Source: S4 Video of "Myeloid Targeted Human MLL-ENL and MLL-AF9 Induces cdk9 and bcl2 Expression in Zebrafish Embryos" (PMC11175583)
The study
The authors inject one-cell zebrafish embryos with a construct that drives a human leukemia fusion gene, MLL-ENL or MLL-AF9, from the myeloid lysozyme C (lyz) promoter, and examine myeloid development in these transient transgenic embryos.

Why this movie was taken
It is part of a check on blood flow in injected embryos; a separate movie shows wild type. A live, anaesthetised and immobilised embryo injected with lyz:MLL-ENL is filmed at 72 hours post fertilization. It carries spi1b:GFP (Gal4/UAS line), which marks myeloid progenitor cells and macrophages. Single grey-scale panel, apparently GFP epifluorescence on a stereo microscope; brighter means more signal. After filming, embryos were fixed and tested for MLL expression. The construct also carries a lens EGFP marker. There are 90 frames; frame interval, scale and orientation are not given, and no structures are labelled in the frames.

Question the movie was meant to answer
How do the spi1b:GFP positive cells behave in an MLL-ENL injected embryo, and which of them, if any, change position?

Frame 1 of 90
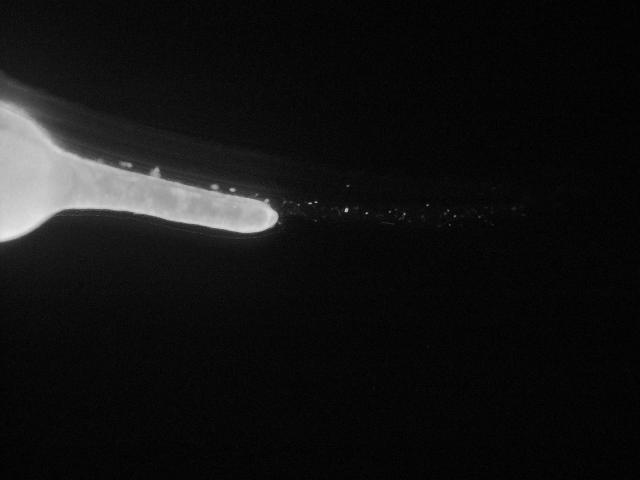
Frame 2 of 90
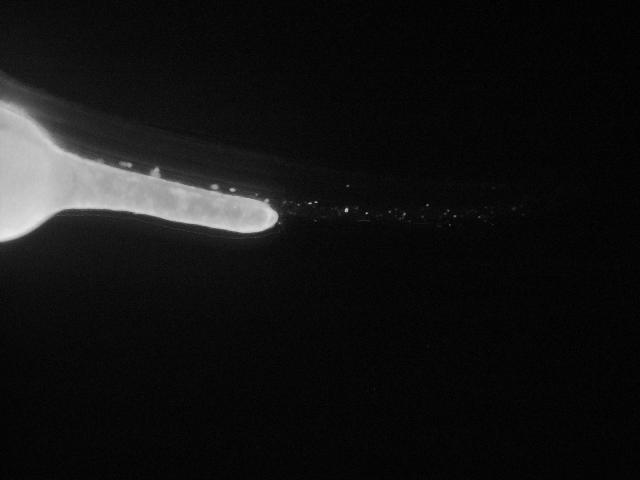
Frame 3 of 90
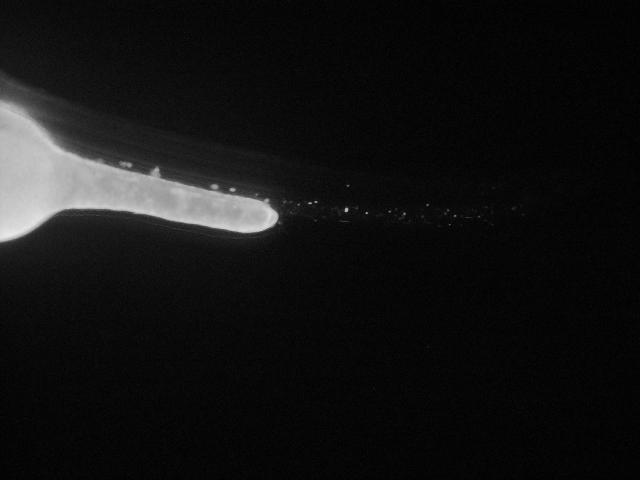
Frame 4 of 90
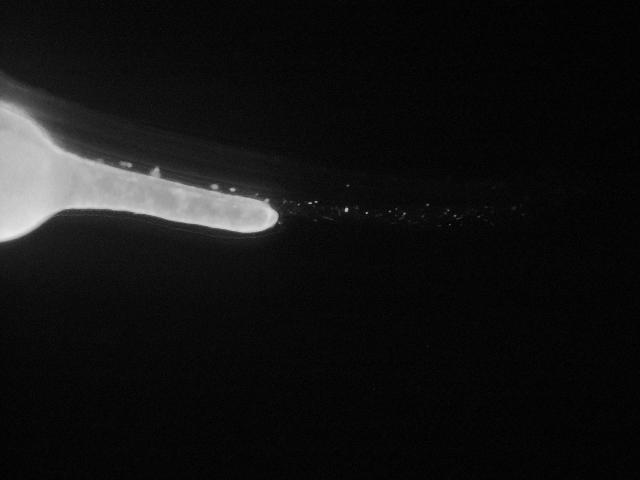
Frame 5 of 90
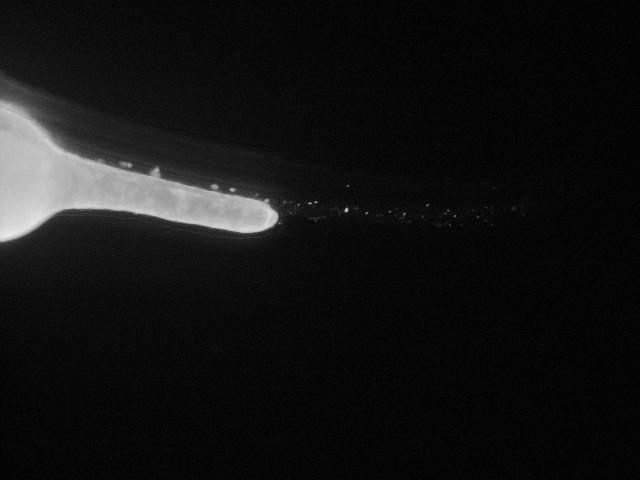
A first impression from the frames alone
One spi1b:GFP cell moves at an intermediate speed, probably rolling on or tethered to vein endothelium. Seen: one cell creeps only headward by about seven of its own widths, while neighbours stay put and fast cells pass beside it. The kymograph line in the posterior niche catches a small spot that persists from about frame 22 to 59 and shifts slightly dorsally; this is probably the same cell crossing slowly. Fast cells touch that line for about one frame (near frames 3 and 57). Established: leukocytes can roll on endothelium through transient bonds. Inference: the cell is inside or against the vein and held back by such bonds, and its slight dorsal drift suggests it follows a wall or plexus branch rather than the main stream. A slow cell is also reported in the wild-type movie, so MLL-ENL need not be the cause.

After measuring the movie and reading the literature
A blood cell inching along beside fast flow
In the tail of a leukemia-gene-injected zebrafish embryo, one fluorescent blood cell crept headward in starts and stalls while others raced past about 35 times faster, and a normal embryo also had one slow cell, so this looks like ordinary braking of a blood cell at a vessel wall or in a narrow channel.

What cannot be tested comes first: nothing marks the vessel wall, depth, adhesion molecules or MLL in this cell, and the movie has no stated time scale. Rolling on endothelium is therefore an inference.

The slow cell itself is real. In the tail blood-forming tissue of one MLL-ENL embryo, 1 of 39 tracked spi1b:GFP cells creeps. It moves 27 pixels headward in 90 frames, nine to ten of its own widths, while 15 stationary cells shift less than a pixel and the field does not drift. It slows from 0.53 to 0.13 pixels per frame, lurches about 7 pixels in frames 62-67, then slows again beside a stationary cell, where its identity is less sure. Fast cells pass at 9-12 pixels per frame, 2 of 3 in its own lane in projection. The kymograph spot is this cell, but its dorsal shift is below a pixel and reverses.

The embryos carry their own clock. Body oscillation peaks at 0.244 cycles per frame here and about 0.335 in wild type. If this is heartbeat at the paper's 133 and 157 beats per minute, filming ran at about 8-9 frames per second; aliasing could lower that threefold. With a rough assumed scale, the cell travels several micrometres per second. Interstitial neutrophils make 5-6 micrometres per minute and patrolling monocytes 9-36. The most pessimistic reading leaves only about a twofold margin over the latter, so crawling is unlikely but not excluded.

Some measurements do not help the rolling idea. Steps locked to the heartbeat are only marginally above the static cells, vertical pulsation is tissue motion, and the wild-type cell's slow phase shows none. A slow plexus channel could give the same track, and slow plexus flow is published.

Wild type also has 1 clear slow cell, which pauses near a bright immobile cell and leaves at about 2-3 pixels per frame toward the ventral stream. Its track is interrupted. With one cell in each of two embryos, nothing points to MLL-ENL and no rates can be compared; the paper places MLL-positive cells on the yolk.

The paper uses both movies only to say that cells circulate; Figures 1 and 2 plot no such motion. The nearest paper opened counts neutrophils in this vein with and without CD18 without a slow track in the passages read. What remains is a small, ordinary case of a known kind: flow-driven movement with braking, 0.75; true bond-mediated rolling, 0.4.

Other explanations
1) Slow flow or squeezing in a narrow plexus channel, no specific adhesion: the wild-type cell takes a side path to the ventral stream, pausing then moving at about 2-3 px/frame; red cells in the plexus were modelled with an inlet maximum of 60 um/s. Against: 2 of 3 fast cells pass in the same projected lane, though perhaps at another depth. 0.35 (with rolling or tethering 0.4 this makes the 0.75 for flow-driven). 2) Active intravascular crawling or interstitial migration: against, inferred speed too high and strictly downstream; not excluded because interval and scale are inferred. 0.2. 3) Several cells in turn: against, unbroken track in frames 1-62; ambiguous later. 0.03. 4) Drift, focus or compression: against, 15 static cells stay put. 0.01. 5) Caused by MLL-ENL: against, also in wild type, and MLL-positive cells are on the yolk in the paper. One cell per embryo permits no rate comparison. 0.03 (may overlap with the others).

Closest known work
Nearest opened: PMC8453019, zebrafish neutrophils counted in the posterior caudal vein at 3 and 5 dpf; more in circulation without CD18. Same: myeloid cells, same vessel and age, adhesion-dependent traffic. Differs: counts after wounding, no slow-cell track in the passages read. PMC5742122 (opened): rolling versus patrolling speeds in mouse vessels. PMC5054008 (opened): single red cells in the zebrafish caudal plexus, slow flow, no adhesion passage found. PMC10721208 (opened): flow model of the same bed. PMC8302694 (opened) and PMC8437435 (opened): nothing relevant in the passages searched. PMC8280113 (abstract only): leukemic cells rolling slowly in vitro. Left as new: only a tracked stick-and-step spi1b:GFP cell in an unwounded 72 hpf tail, one in each of two embryos.

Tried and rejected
First crop was too ventral and missed the cell. Heartbeat-locked stepping looked strong at first (y R2 0.46, x p<0.01) but one static cell matched x (0.177 px/frame), and with 15 static references y is tissue motion and x only marginal. Dorsal drift rejected. The automatic search links spots imperfectly: in wild type it flags 4 of 66 tracks, of which one is the start of the known slow cell, wrongly joined to a stationary neighbour, and three are 3-5 px shifts that I read as switches between adjacent spots but did not check one by one; it also misses the late wild-type run. So 'only one slow cell' is firmer in S4 than in S3. The wild-type track is faint and interrupted behind a bright immobile cell.

